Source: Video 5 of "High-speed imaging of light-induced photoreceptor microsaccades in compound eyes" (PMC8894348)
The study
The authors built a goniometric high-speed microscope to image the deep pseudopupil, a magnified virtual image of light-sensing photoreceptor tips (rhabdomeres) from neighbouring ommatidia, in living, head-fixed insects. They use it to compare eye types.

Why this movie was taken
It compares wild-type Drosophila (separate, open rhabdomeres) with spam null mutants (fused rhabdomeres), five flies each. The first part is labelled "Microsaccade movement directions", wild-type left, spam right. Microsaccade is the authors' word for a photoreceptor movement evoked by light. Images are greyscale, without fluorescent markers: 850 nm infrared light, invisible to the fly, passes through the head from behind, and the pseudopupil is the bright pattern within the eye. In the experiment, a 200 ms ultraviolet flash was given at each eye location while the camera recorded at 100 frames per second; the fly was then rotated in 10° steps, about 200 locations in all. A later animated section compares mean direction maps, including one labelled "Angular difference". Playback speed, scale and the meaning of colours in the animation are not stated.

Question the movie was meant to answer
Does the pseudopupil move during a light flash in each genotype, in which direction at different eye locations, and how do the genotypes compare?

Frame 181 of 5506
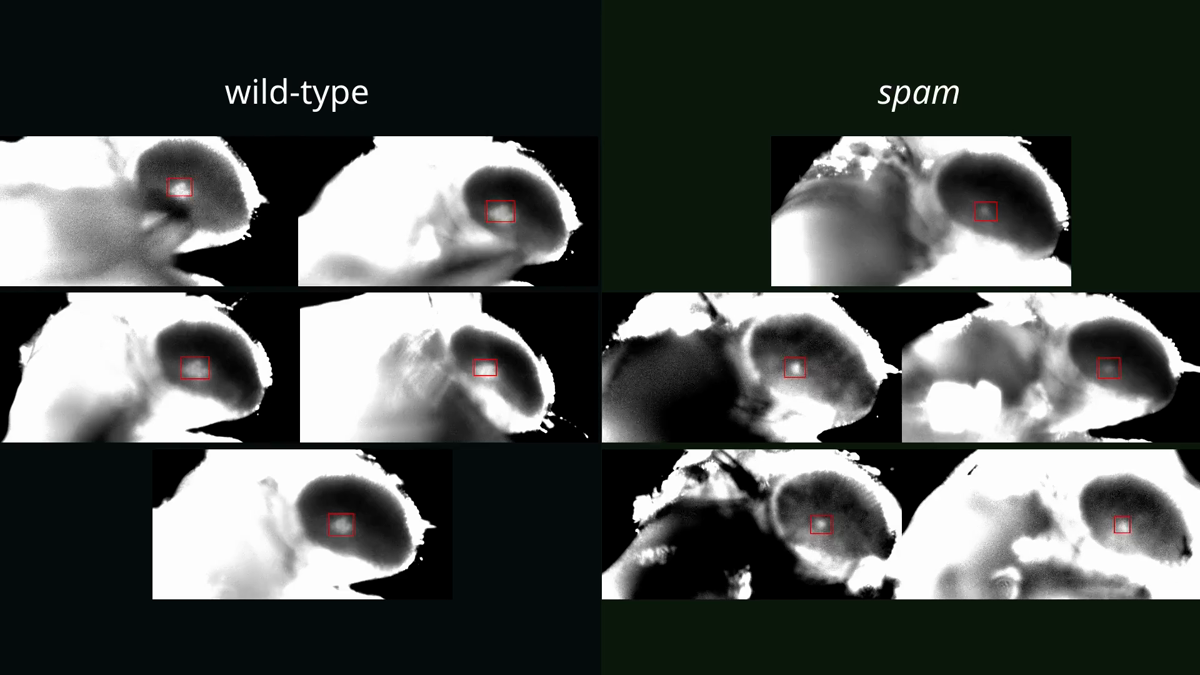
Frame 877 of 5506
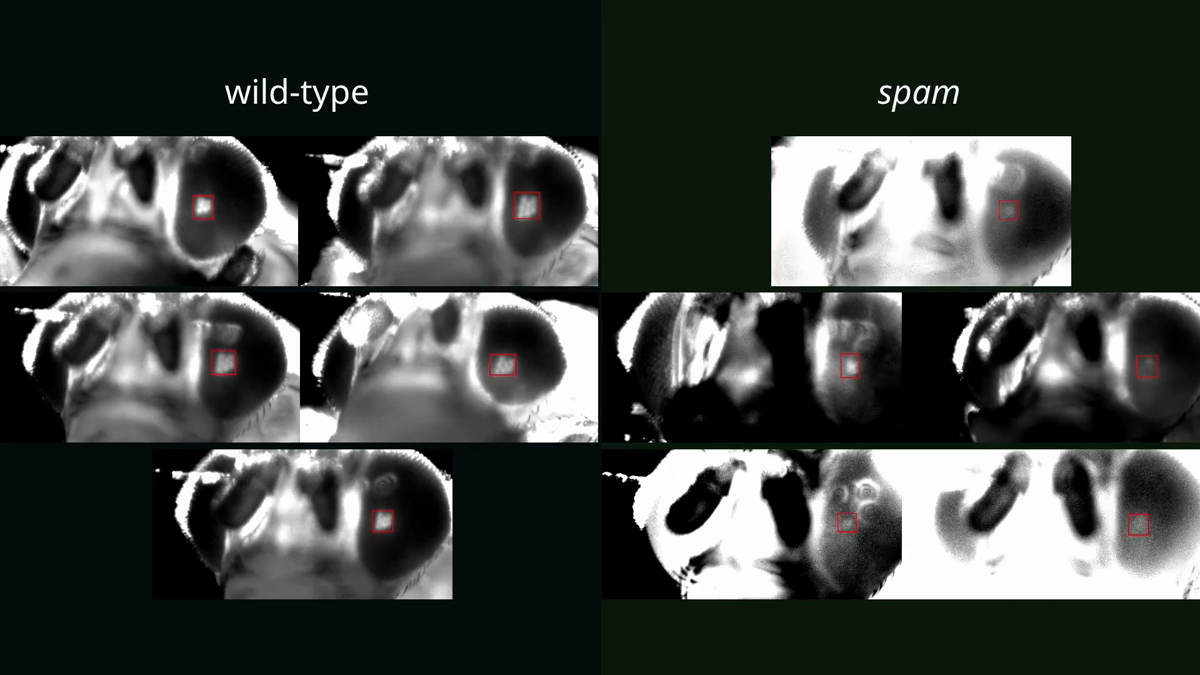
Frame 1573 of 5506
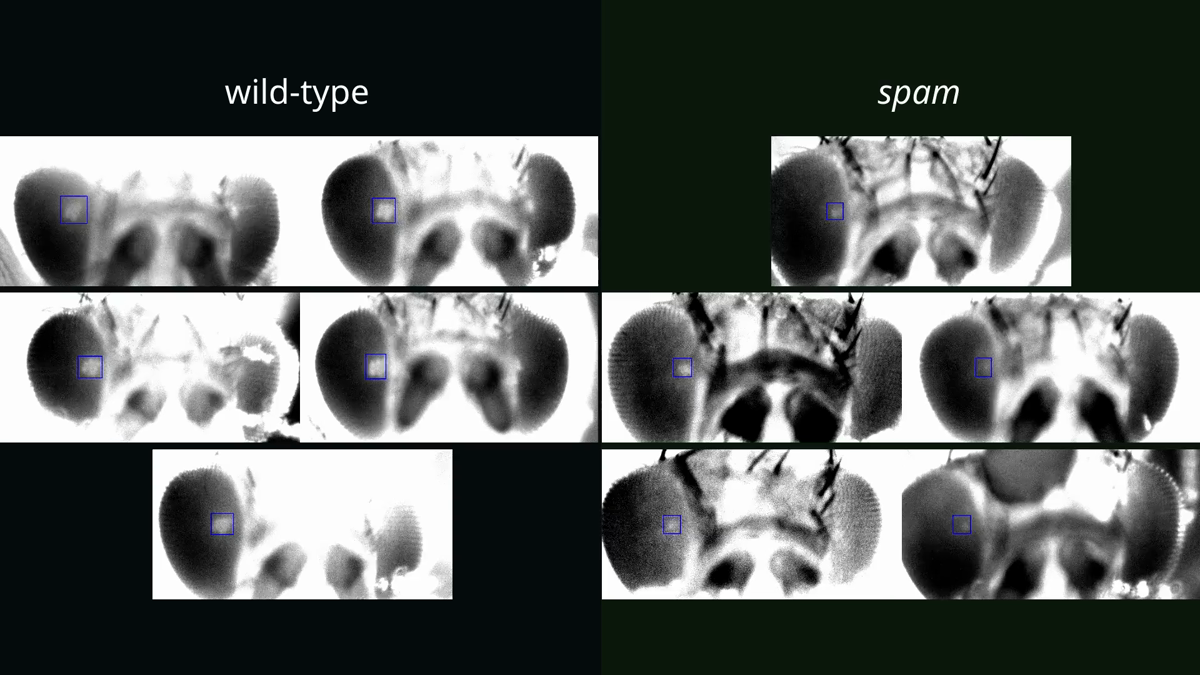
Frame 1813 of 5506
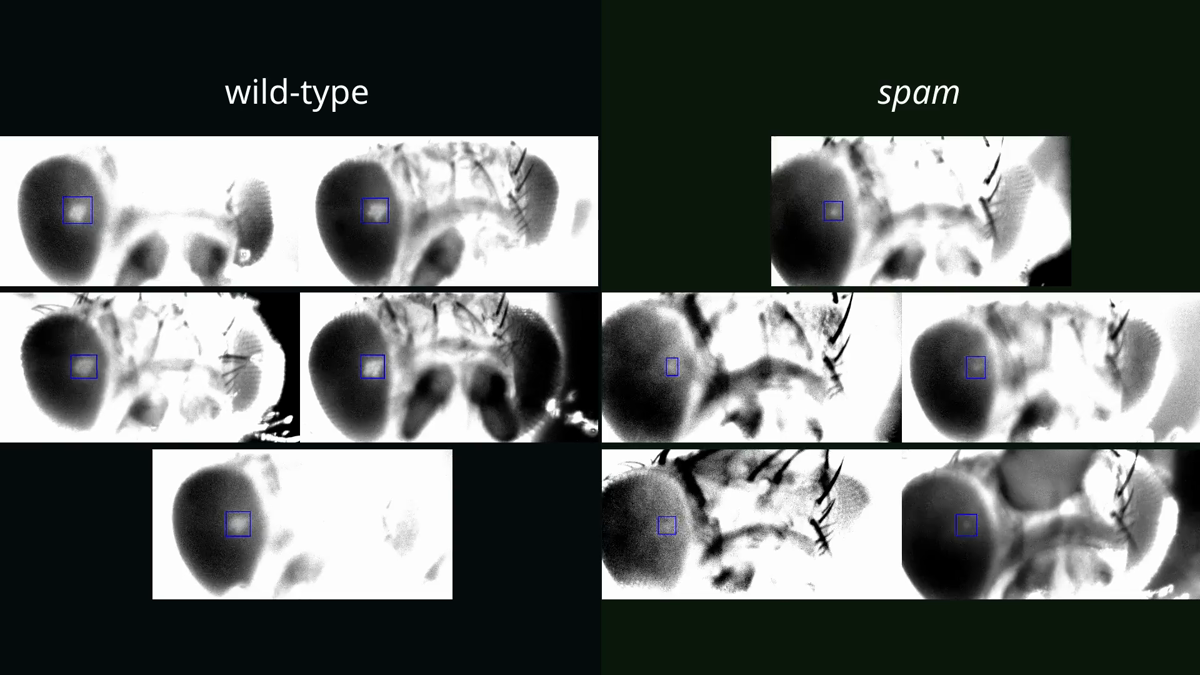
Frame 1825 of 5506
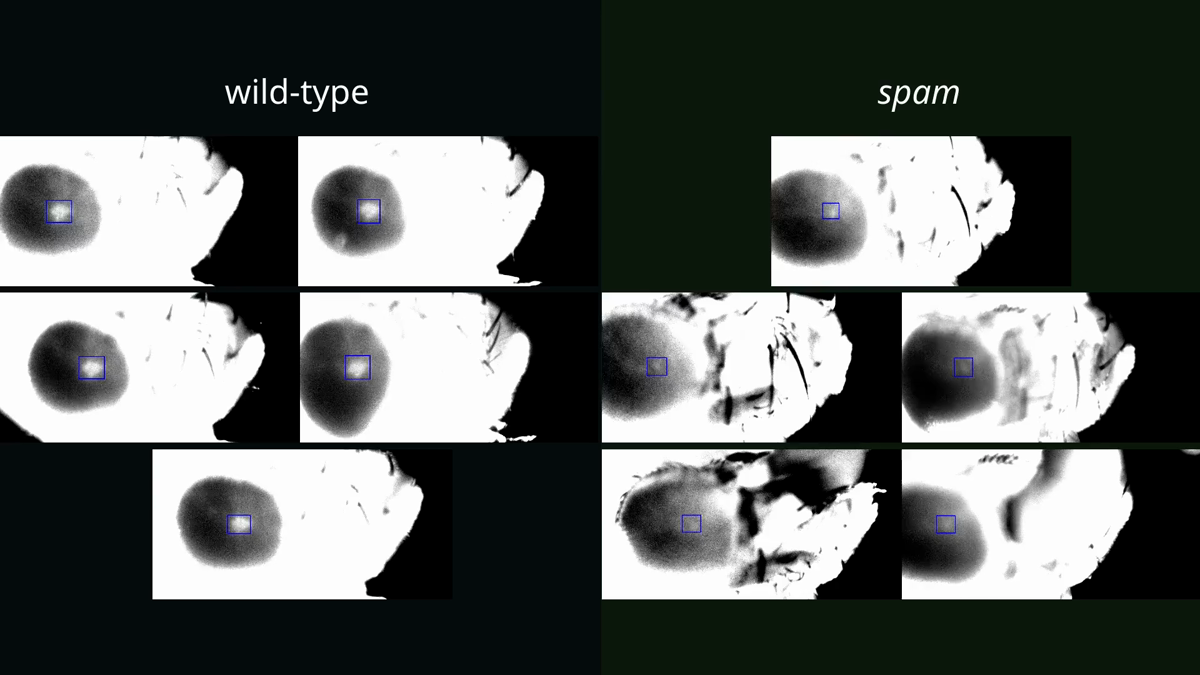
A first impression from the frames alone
Movement direction turns smoothly with no up-down reversal, although ommatidial chirality flips at the equator. Seen: wild-type pseudopupils move up and outward lateroventrally, straight up at the front and medially on top, and the mean map turns gradually. Established: dorsal and ventral ommatidia carry mirror-image rhabdomere trapezoids. If rhabdomere layout alone set the pull, some mirrored change at the equator would be expected. Inference: the direction is set by something that varies continuously, such as anchoring to pigment or cone cells, tilt of the ommatidial axis or gradual ommatidial rotation. The spam map keeps the broad plan, so separate rhabdomeres are not needed for it.

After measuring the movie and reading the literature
Fly photoreceptor twitch ignores the eye's mirror line
In five normal fruit flies the direction in which light makes photoreceptors twitch turns smoothly from the bottom to the top of the eye, although published maps of the receptor layout flip to their mirror image at the midline, so layout alone is unlikely to set the direction.

The decisive test cannot be run here: movement and receptor layout in the same ommatidia, in fine steps across the equator. What follows compares live tracking in five wild-type flies with the authors' rendered layout maps.

When light hits a fly photoreceptor it contracts and its tip swings sideways. The tips in the lower half of the eye are arranged as a mirror image of the upper half. The first reader noticed that the swing does not seem to mirror.

That holds in wild type. Tracking the bright spot itself gives upward movement in 101 of 102 records, turning from -31 degrees (lateral) ventrally through -1 and 21 to 43 (medial) dorsally. The overlay box shows the same turn in 5 of 5 flies, less cleanly: upward in 75 of 82, 25 of 29 and 53 of 63 poses, with one fly ambiguous at the midline. On the back of the head it is no longer upward. The mean map has no step at the midline, 2.6 and 1.6 degrees with intervals including zero. It is interpolated over about 10 degrees, but a similar axis measurement finds a 50 to 68 degree jump in the rhabdomere map.

The interpretation is only partly supported. Off the equator the unsigned line of movement does mirror roughly, and the authors state that it follows R1-R2-R3. I measured its angle to the R3-R6 line in Video 6: 12 degrees dorsally, 49 ventrally. The same fit with optic flow in Video 3 gives 79 and 81. Close to the equator that control also wobbles, so I rely on the hemisphere difference more than on the step. The published best fit of 24 to 27 degrees lies between two values. R3 also points poleward in both frontal halves while movement is upward in both, so polarity relative to R3 reverses.

A pull fixed to mirrored cells would not do this (inference). Anchoring, tilt or tension could; none is tested. Spam gives weak support: its plan is broadly similar in the mean map, but single poses are noisy (upward 63 of 81, 20 of 29, 38 of 62) and the map is rotated up to about 45 degrees near the midline. Fused rhabdomeres need not mean lost chirality.

The ingredients are published (Fig. 4c, Fig. 6c, Video 6, PMC8944591), and the ground-flow/sky-flow split there implies the sign change. What I did not find in the text read is the conflict with chirality, the reversal and the two offsets; the SI of PMC8944591 was not available.

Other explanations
1. Trapezoid sets the axis (authors: along R1-R2-R3, hardwired). For: best mean rotation 24-27 deg, rough axis agreement off the equator. Against: 12 vs 49 deg between hemispheres and reversed polarity. One-to-one form 0.12; partial influence on the axis 0.5.
2. Interpolation hides a step: nearest vector within 10 deg is averaged. Against: the rhabdomere glyph map still shows its jump (its own interpolation is not described in the passages read), and unaveraged image tracking goes -31, -1, 21, 43 deg in four broad bands. A step confined to about 10 deg is not excluded. 0.12.
3. Camera-fixed bias or whole-head jerk. Against: two eyes mirror, direction turns with fly rotation and ceases to be upward at the back. Head movement was not subtracted. 0.07.
4. Eye-muscle drift. Paper argues against it from speed; not tested here. 0.07.
5. Error in hand-measured rhabdomere angles or different fly alignment. Could shift offsets, hard to make a 37 deg hemisphere difference that vanishes against optic flow. 0.15.
6. Axial recoil changing pseudopupil shape or brightness (Fig. 5 shows darkening with movement). Could bias a centroid; correlation tracking by the authors gives the same direction. 0.05.

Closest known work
Nearest, opened: PMC8944591 (its SI not available). Same group; same smooth wild-type field, mirrored rhabdomeres, 'up medially' frontal fast phase, movement along R1-R2-R3; fast phase matches ground flow and slower phase sky flow, which implies a sign change relative to optic flow. Left as new: the conflict with mirrored chirality, polarity relative to R3, and 12 vs 49 deg offsets. PMC8894348 (source, opened). PMC5584993 (opened by keyword): back-to-front movement, little up-down component; no equator analysis in the passages returned. This disagrees with a strong upward component here. PMC8836327 (not opened): planar polarity and chirality.

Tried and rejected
Phase correlation failed (software version); replaced by box tracking and then an independent centroid. Video 2 live tracking undersampled. Naming the R1-R2-R3 side in Fig. 4c dropped because caption and text conflict. Apparent spam step near +10 deg (-24 and -16) discounted as a curved, noisy trend, not as evidence of smoothness. Searches 13, 29, 30, 37 found no other paper on direction across the equator.

